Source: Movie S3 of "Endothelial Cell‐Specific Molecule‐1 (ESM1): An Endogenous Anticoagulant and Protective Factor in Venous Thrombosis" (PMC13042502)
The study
ESM1 is a proteoglycan secreted by endothelial cells. The authors made zebrafish esm1 mutants by CRISPR/Cas9 and examined them for effects on vessel development, blood circulation and coagulation. They also used patient blood samples, knockout mice and biochemical assays.

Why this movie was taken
It is one of three movies (S1-S3) cited for blood flow in the embryos. The printed label gives esm1 ntu29, 48 hpf (hours post-fertilization). This allele carries a 36-base-pair insertion in exon 2, reported to cause a premature stop codon; the paper uses the name for homozygous mutants. Single panel, apparently transmitted light with no fluorescent marker, so any colour would be natural colour rather than a reporter. Red arrows were added by the authors; the available text does not say what they mark. The other two movies are probably the control and the second allele (esm1 ntu28), but their captions do not say so. Frame interval, playback speed and scale are not stated; no clock or scale bar is visible in the first and last frames.

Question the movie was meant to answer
What does blood circulation look like in an esm1 ntu29 embryo at 48 hpf?

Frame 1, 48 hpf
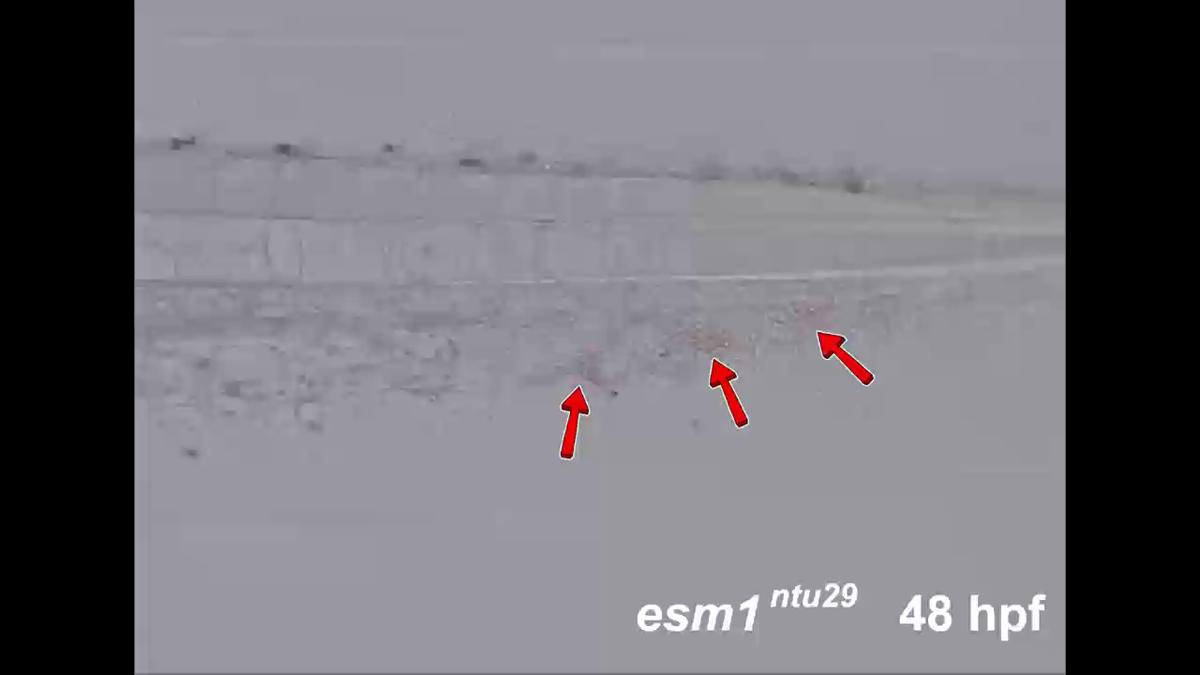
This is the tail of a living zebrafish embryo, where the heart's output turns around. Blood runs tailward in the caudal artery beneath the notochord, then returns through the caudal vein and its plexus, a ventral mesh of channels that also houses blood stem cells at this age. By 48 hpf, circulation is normally brisk, and the primitive red cells carry enough haemoglobin to tint the blood in transmitted light. Endothelial cells line these channels and secrete ESM1; this embryo carries an esm1 allele predicted to truncate the protein, so the movie asks whether blood still moves normally without it.

The axis looks broadly intact: melanophores dot the dorsal edge, the notochord runs straight, and granular ventral tissue fills the plexus region. Within that tissue, three separate patches with a haemoglobin-like tint lie beside the authors' arrows, strung along the ventral tail toward its tapering end. They are probably red cells concentrated locally, either pooled in slow venous channels, held in clots, or leaked outside the vessels. A single frame cannot separate these, nor show whether blood is flowing, and heavy compression hides individual cells and vessel walls. If the patches keep their place and shape, that would favour trapped cells over passing blood.

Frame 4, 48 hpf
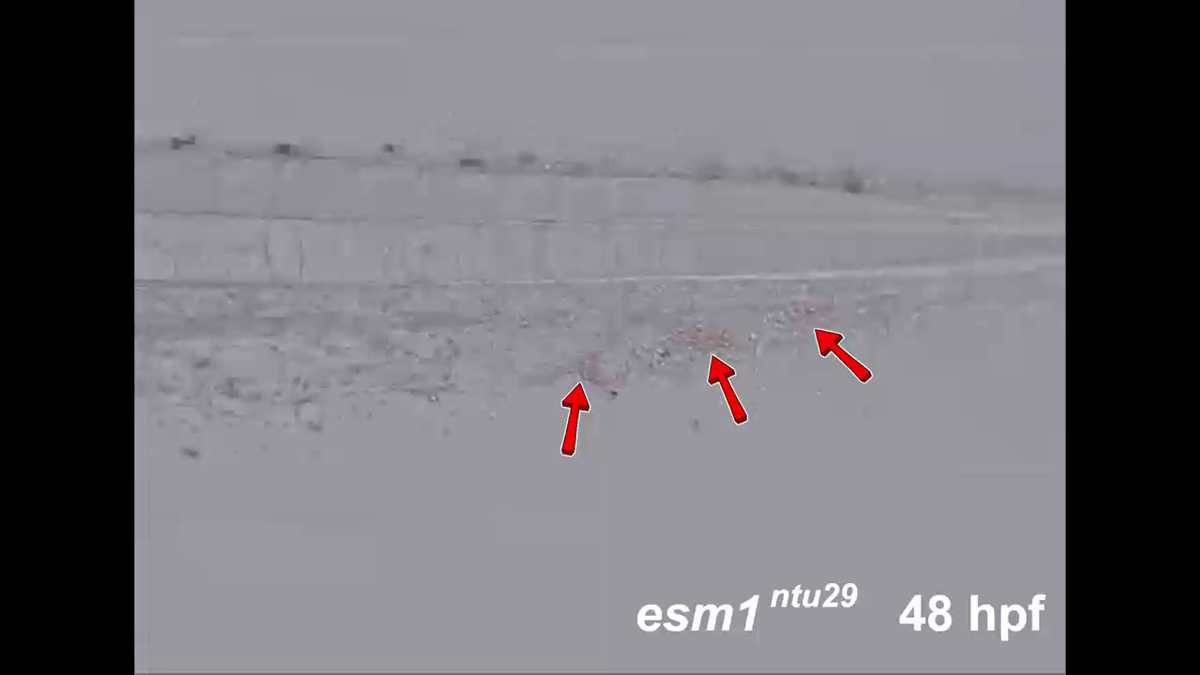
The red cells in the three marked patches stay put over this interval. Each patch keeps its position along the ventral tail and its rough outline, with no sign of one stretching tailward, draining toward the trunk or merging with its neighbour. That leans toward cells held in place, whether stalled in plexus channels, bound in a clot or leaked into tissue, rather than a passing stream. The evidence is weak, though: only a few frames of unknown spacing have passed, and a channel steadily refilled with similar cells could also look unchanged.

No moving cells can be picked out in the caudal artery beneath the notochord or in the venous plexus, but compression could erase them, so I would not call circulation stopped. The grain of the ventral tissue looks crisper now, which probably reflects re-encoding rather than cells arriving.

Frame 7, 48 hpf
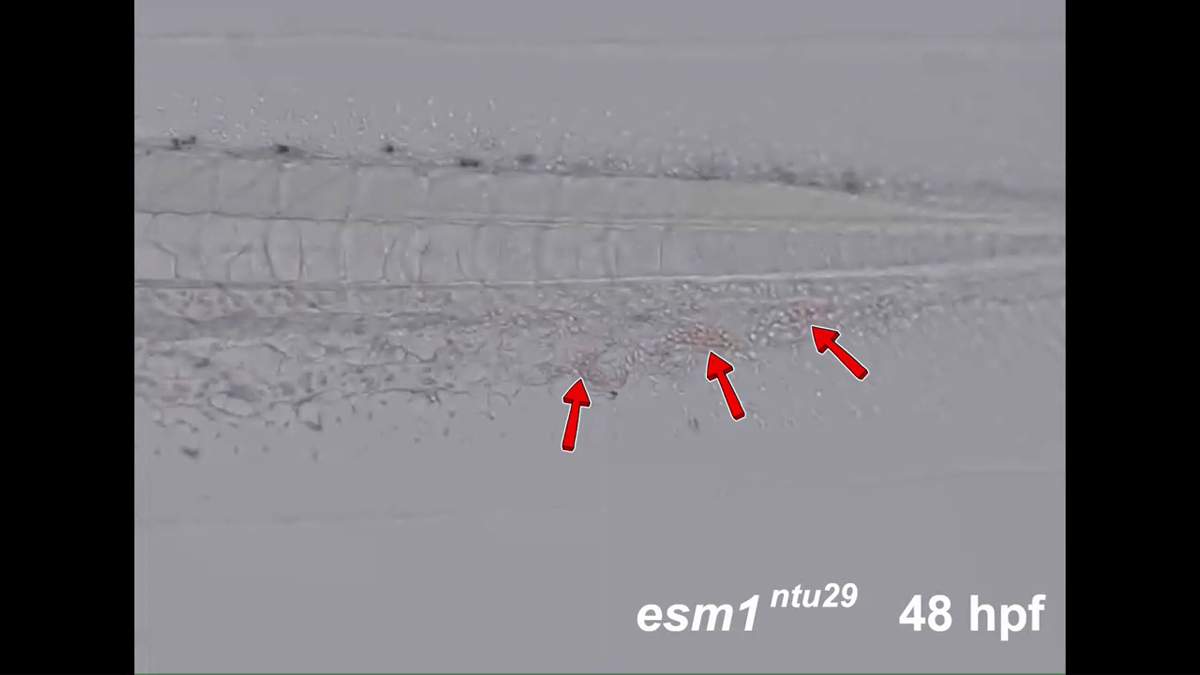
The red cells in the three marked patches are still held where they were, and the clearer picture suggests they are packed together. The middle patch now breaks up into small rounded bodies of roughly blood-cell size relative to the tail, crowded side by side, and none of the three patches drains or spreads. This strengthens the case for stalled cells, though it does not separate pooling in blind or slow venous channels from a clot or a leak, because no continuous vessel wall can be traced around them.

The embryo's circulation also begins to show. Trunkward of the patches, dark rounded cells fill the strip beneath the notochord, where the caudal artery runs, and a channel through the ventral plexus. Those in the ventral channel step toward the trunk together by two or three cell diameters between consecutive frames, as venous return should, and the arterial ones probably step tailward. One clear step is thin evidence, since the encoding is still sharpening, but the stalled patches seem to sit in a tail where blood moves. The notochord's vacuolated cells form an orderly stack, so the axis is not grossly disrupted here.

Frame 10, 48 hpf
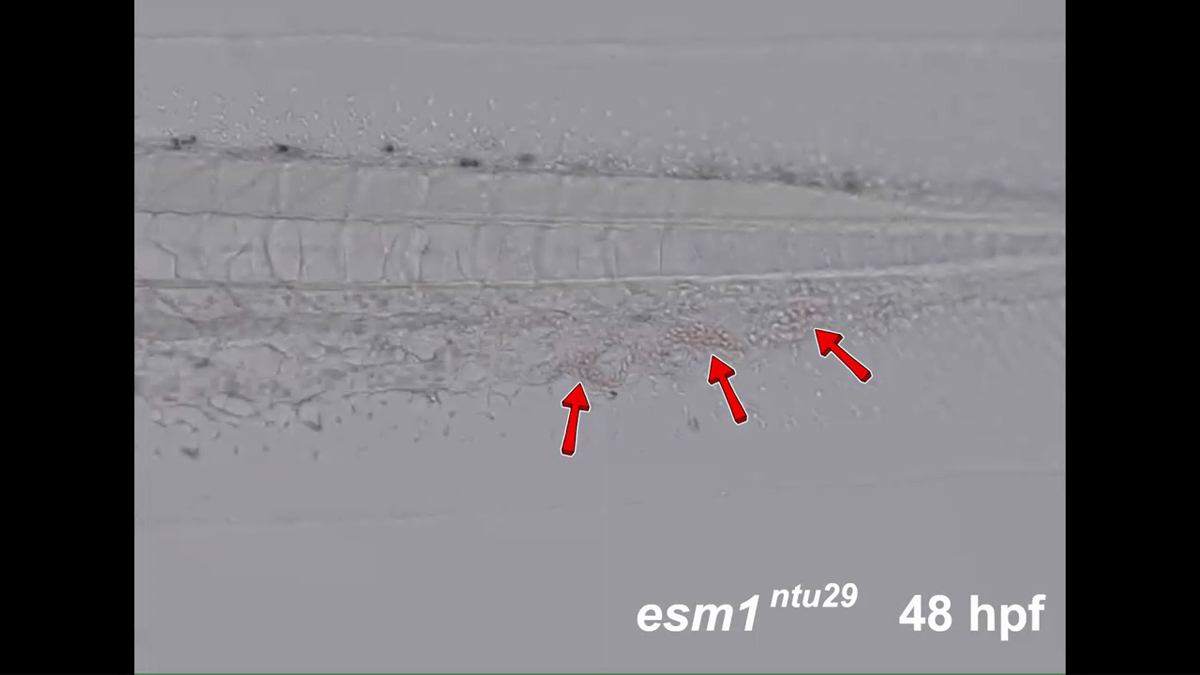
Blood is circulating in this tail while the red cells in the three marked patches stay put. Beneath the notochord, dark rounded cells in the caudal artery advance tailward by several cell diameters from one frame to the next; in the ventral channel, cells return toward the trunk at a comparable rate. The notochord, the muscle and the mesh between the two vessels hardly change over the same frames, so the shifting bodies are blood cells and not compression grain. The heart must therefore be driving blood into the tail, and circulation is not arrested.

The trunkward patch now resolves into small, crowded, tinted bodies like those in the middle patch, so it too is probably packed red cells. Its stronger tint looks like better encoding rather than new arrivals, since its position holds and no cell can be followed into or out of it. The contrast points to local stasis: some red cells are held at the ventral tail while others pass through the main vessels nearby. Whether a clot, a poorly drained pocket or a leak holds them remains open.

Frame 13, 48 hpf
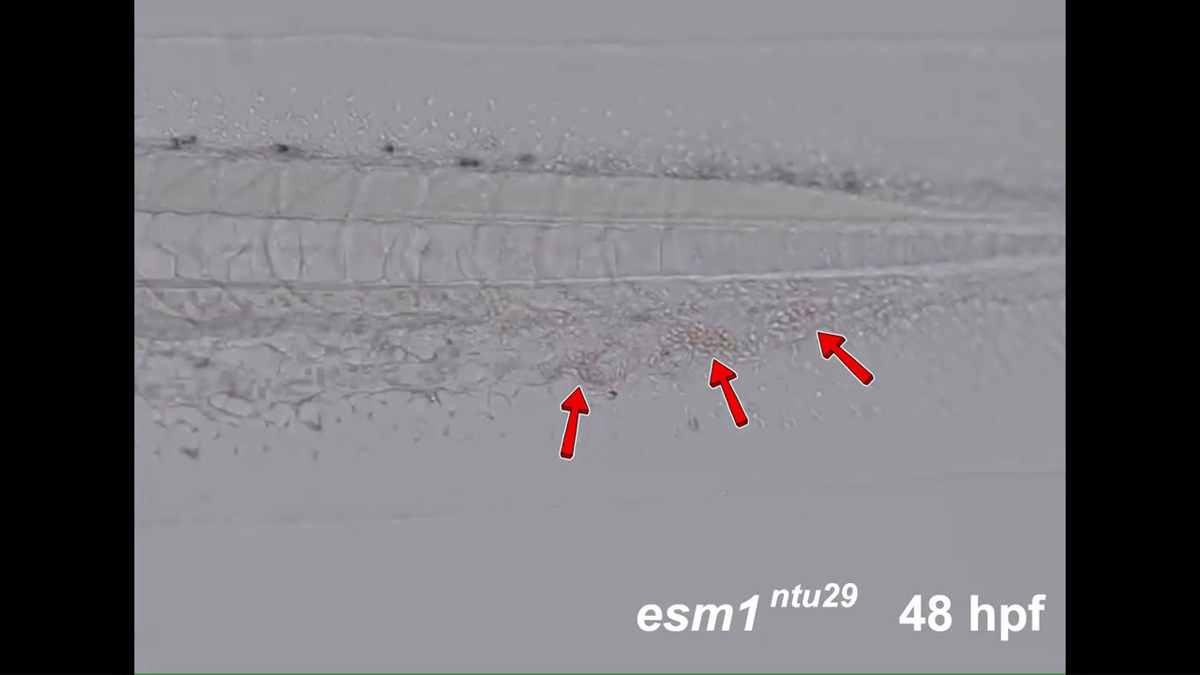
The red cells in the marked patches remain stalled while blood keeps moving past them. The middle group shows this most clearly: its packed, rounded bodies stay separately resolved beside the fixed notochord cells, whereas cells in the caudal artery and the ventral vein change places at every new frame, tailward in the artery and trunkward in the vein. Their steps vary from about one to several cell diameters, perhaps because the flow is pulsatile. The arrows' slight shift is not shared by the cells beneath them. Faint tint between the trunkward and middle patches hints that a blood-filled channel links the two, though it is too weak to trace here.

ESM1 carries a dermatan sulfate chain [PMC3625564], and dermatan sulfate activates heparin cofactor II, which inhibits thrombin [PMC7008404], so its loss might favour clotting. That is only a guess: a poorly remodelled plexus could strand cells just as well, and a leak remains possible. A general failure of the pump looks less likely, since blood reaches and leaves this part of the tail.

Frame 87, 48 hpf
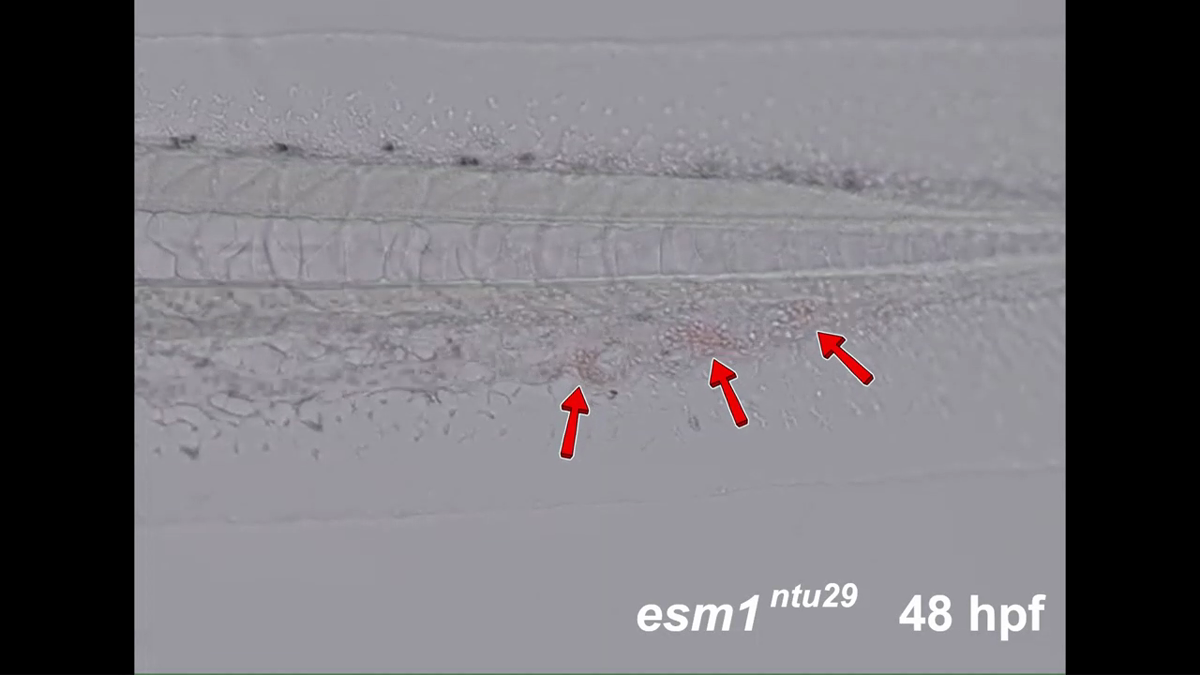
The heart drives a full circuit through this tail, and the three stalled groups sit beside it. Blood cells stream tailward in the caudal artery, and the strip of moving cells bends back near the tail tip, skirts the ventral side of the tailmost and middle groups, and splits into two limbs before rejoining as the caudal vein, which carries cells to the trunk. The crowded strip between the middle and trunkward groups is part of this route, so a flowing channel does link them. Direction is clear in the artery and vein; around the tip, cells move too fast to follow.

The packed cells keep their neighbours but are not quite still. The middle group rocks to and fro along the body axis about every 15 frames, by roughly a quarter of a cell's spacing, while the notochord stays fixed. Its trunkward end swings about four times as far as its tailward end, as if it were anchored tailward and open to the pressure pulse. The rhythm is slower than the arrows' own 12-frame cycle, and the vein seems to surge at the same interval, so this is probably the heartbeat. That favours a plug or pool still coupled to a vessel over cells sealed off in tissue, but does not separate clot from pooling.

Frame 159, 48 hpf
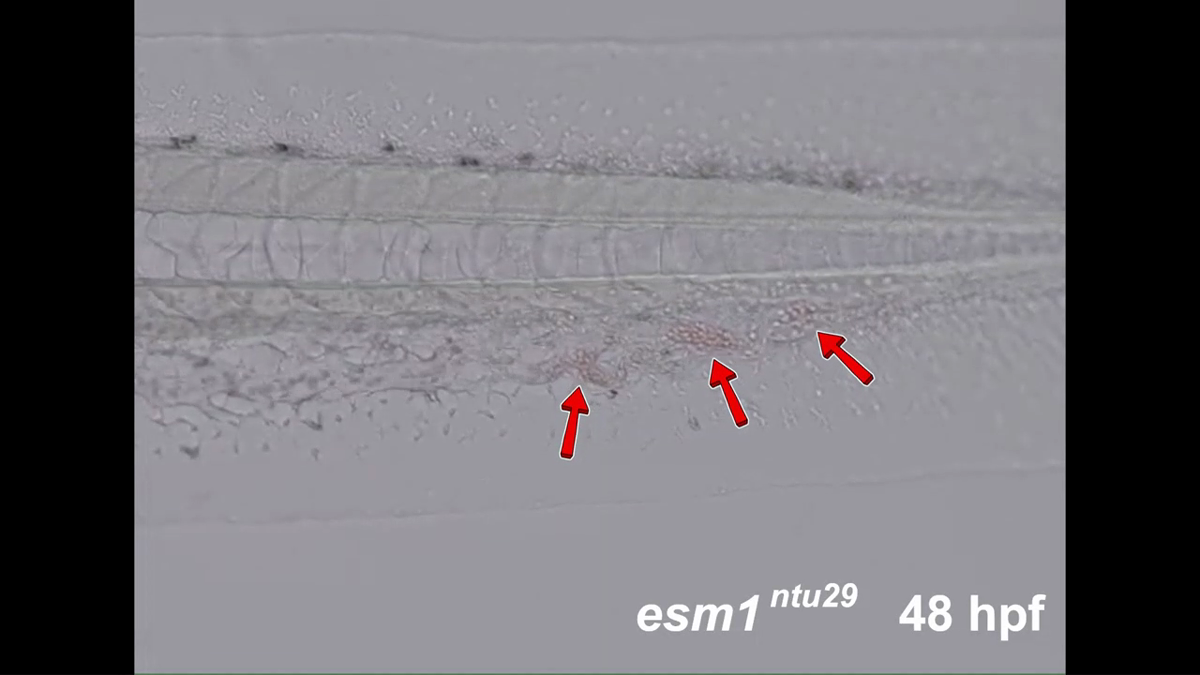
Blood keeps circulating and the stalled groups stay where they are, so flow past them is not washing them away. Cells run tailward beneath the notochord and trunkward in the ventral vein, and single cells can be followed for many frames in the slower channel between the two. The ventral limb of the returning vein curves around the trunkward group and carries cells toward the trunk beside it, yet none of the three groups has drained, grown or joined another.

The middle group continues to rock about every 15 frames, at a different rhythm from the arrows' shifting, with its cells keeping the same neighbours. The trunkward and tailmost groups move much less, so they are either held more firmly or less exposed to the pulse.

The tailmost group resolves into a few rounded, tinted cells with a faint curved edge beneath them, next to the moving stream, and the trunkward group has a forked outline. Both shapes would fit cells lodged in pockets and branches of the venous plexus, and fit less easily with blood spread freely through loose tissue. That is a guess, since no complete wall encloses them, and pooling and clotting would look alike here.

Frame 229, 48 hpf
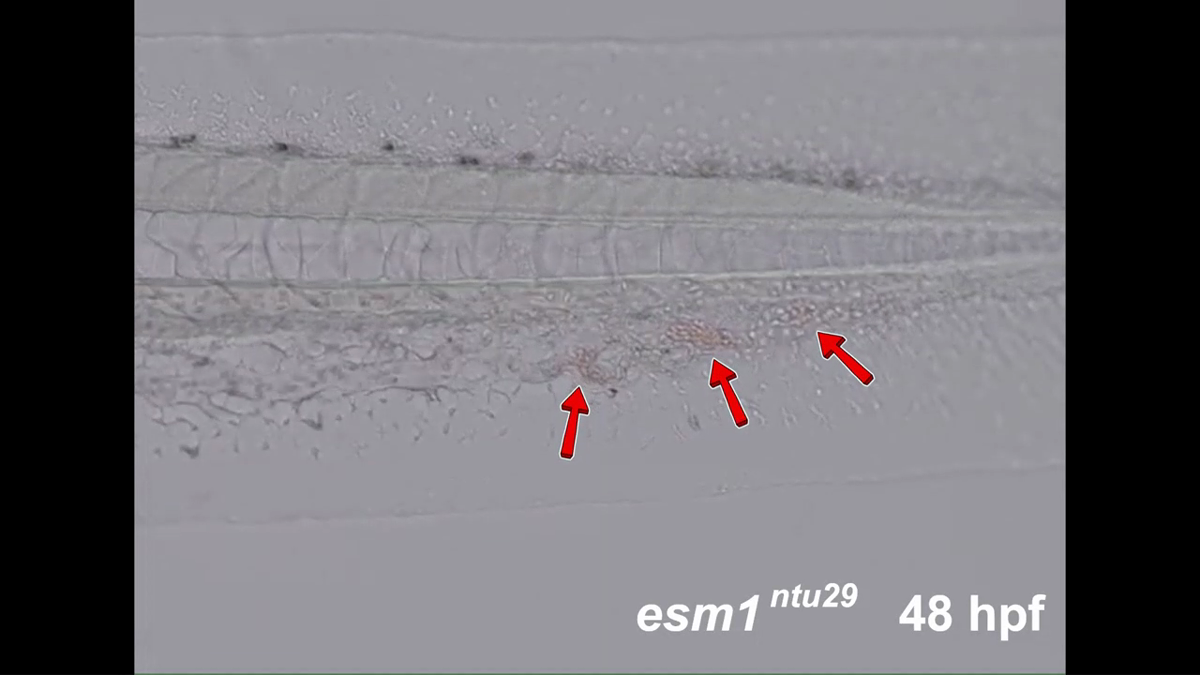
The red cells in the three marked groups remain stalled while circulation goes on around them. After several more beats, the trunkward group keeps its forked outline, the middle one its packed, rounded bodies and the tailmost its few cells. None has drained or spread, and the middle group's slightly paler tint is within the flicker between neighbouring frames. The middle group still rocks with the pulse and returns to the same place each time, so the pressure reaching it does not dislodge it.

The faint haemoglobin-like tint beneath the notochord lies in a strip where cells move tailward throughout, so it is consistent with passing arterial blood; its coming and going says little, because the cells there move whether or not tint is visible. In the quieter channel between artery and ventral vein, single cells pass toward the trunk one after another. Blood therefore has several return routes, and one of them skirts the stranded cells. A clot would explain cells that hold together beside a moving stream; a side pocket that the stream does not sweep would explain it too.

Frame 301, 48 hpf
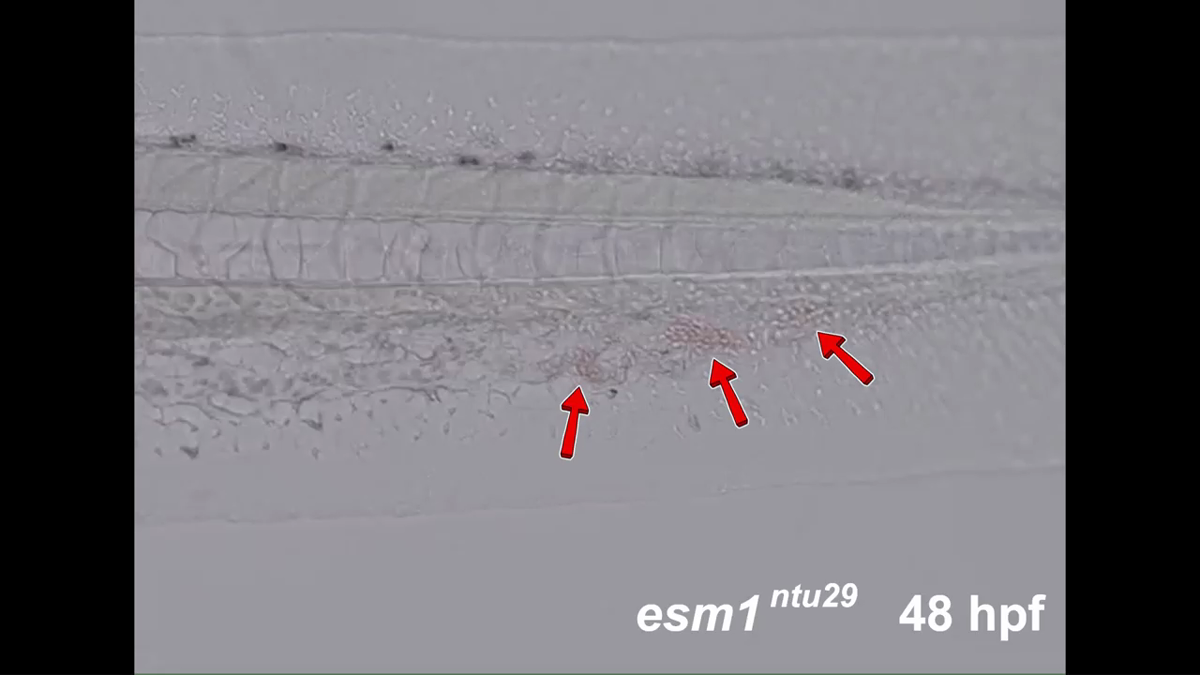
The red cells remain stalled in the ventral tail, and no group has cleared, grown or joined another, although the artery still sends cells tailward and the vein still returns them. The middle group is the clearest case: its rounded cells form a tight cobblestone within the same outline and rock in place with each pulse. The trunkward group keeps its fork. The paler tailmost cells are within the flicker between neighbouring frames, so they do not show cells leaving.

Lasting, local stasis beside a working circulation is what this embryo shows. A similar mix occurs in zebrafish smarca5 mutants at this age: red-cell clots lodge in the caudal vein plexus while most red cells keep circulating, the clots contain no bright CD41 thrombocytes, and a thrombin inhibitor partly prevents them [PMC8594921]. If the groups here are clots, they too could be red cells held by adhesion or fibrin without many thrombocytes, but that is a guess. Blood pooled in unswept plexus pockets would look the same, and this embryo alone cannot tie either to losing ESM1.

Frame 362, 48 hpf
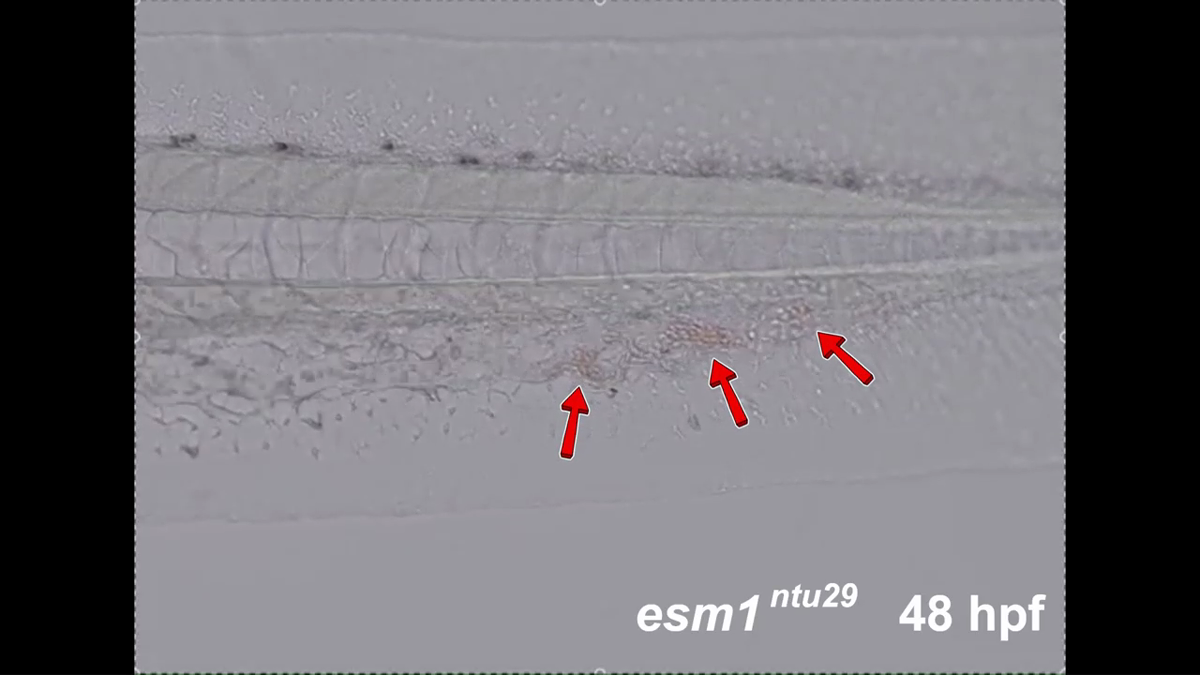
The red cells remain stalled in the ventral tail while fresh cells keep passing through the caudal artery and vein. The trunkward group keeps its fork, the middle one its tightly packed rounded bodies, and the tailmost its small cluster next to untinted rounded cells, with no cell followed into or out of any of them. The tint shifts slightly in all three groups, but it also wavers between neighbouring frames, so it does not show haemoglobin losing oxygen or cells leaving.

An editing outline appears around the picture, but the embryo is still being watched live: the pattern of moving cells keeps changing and does not repeat earlier frames, and the middle group goes on rocking at the same rhythm. Persistence here is therefore real evidence that the cells are held. Clotting, a poorly swept pocket of the plexus and leakage all remain possible, although rocking with the pulse makes cells loose in tissue less likely for the middle group. Output of the heart cannot be measured, since it is out of view, but the pulse and the arterial stream show that it is beating and moving blood to the tail tip.

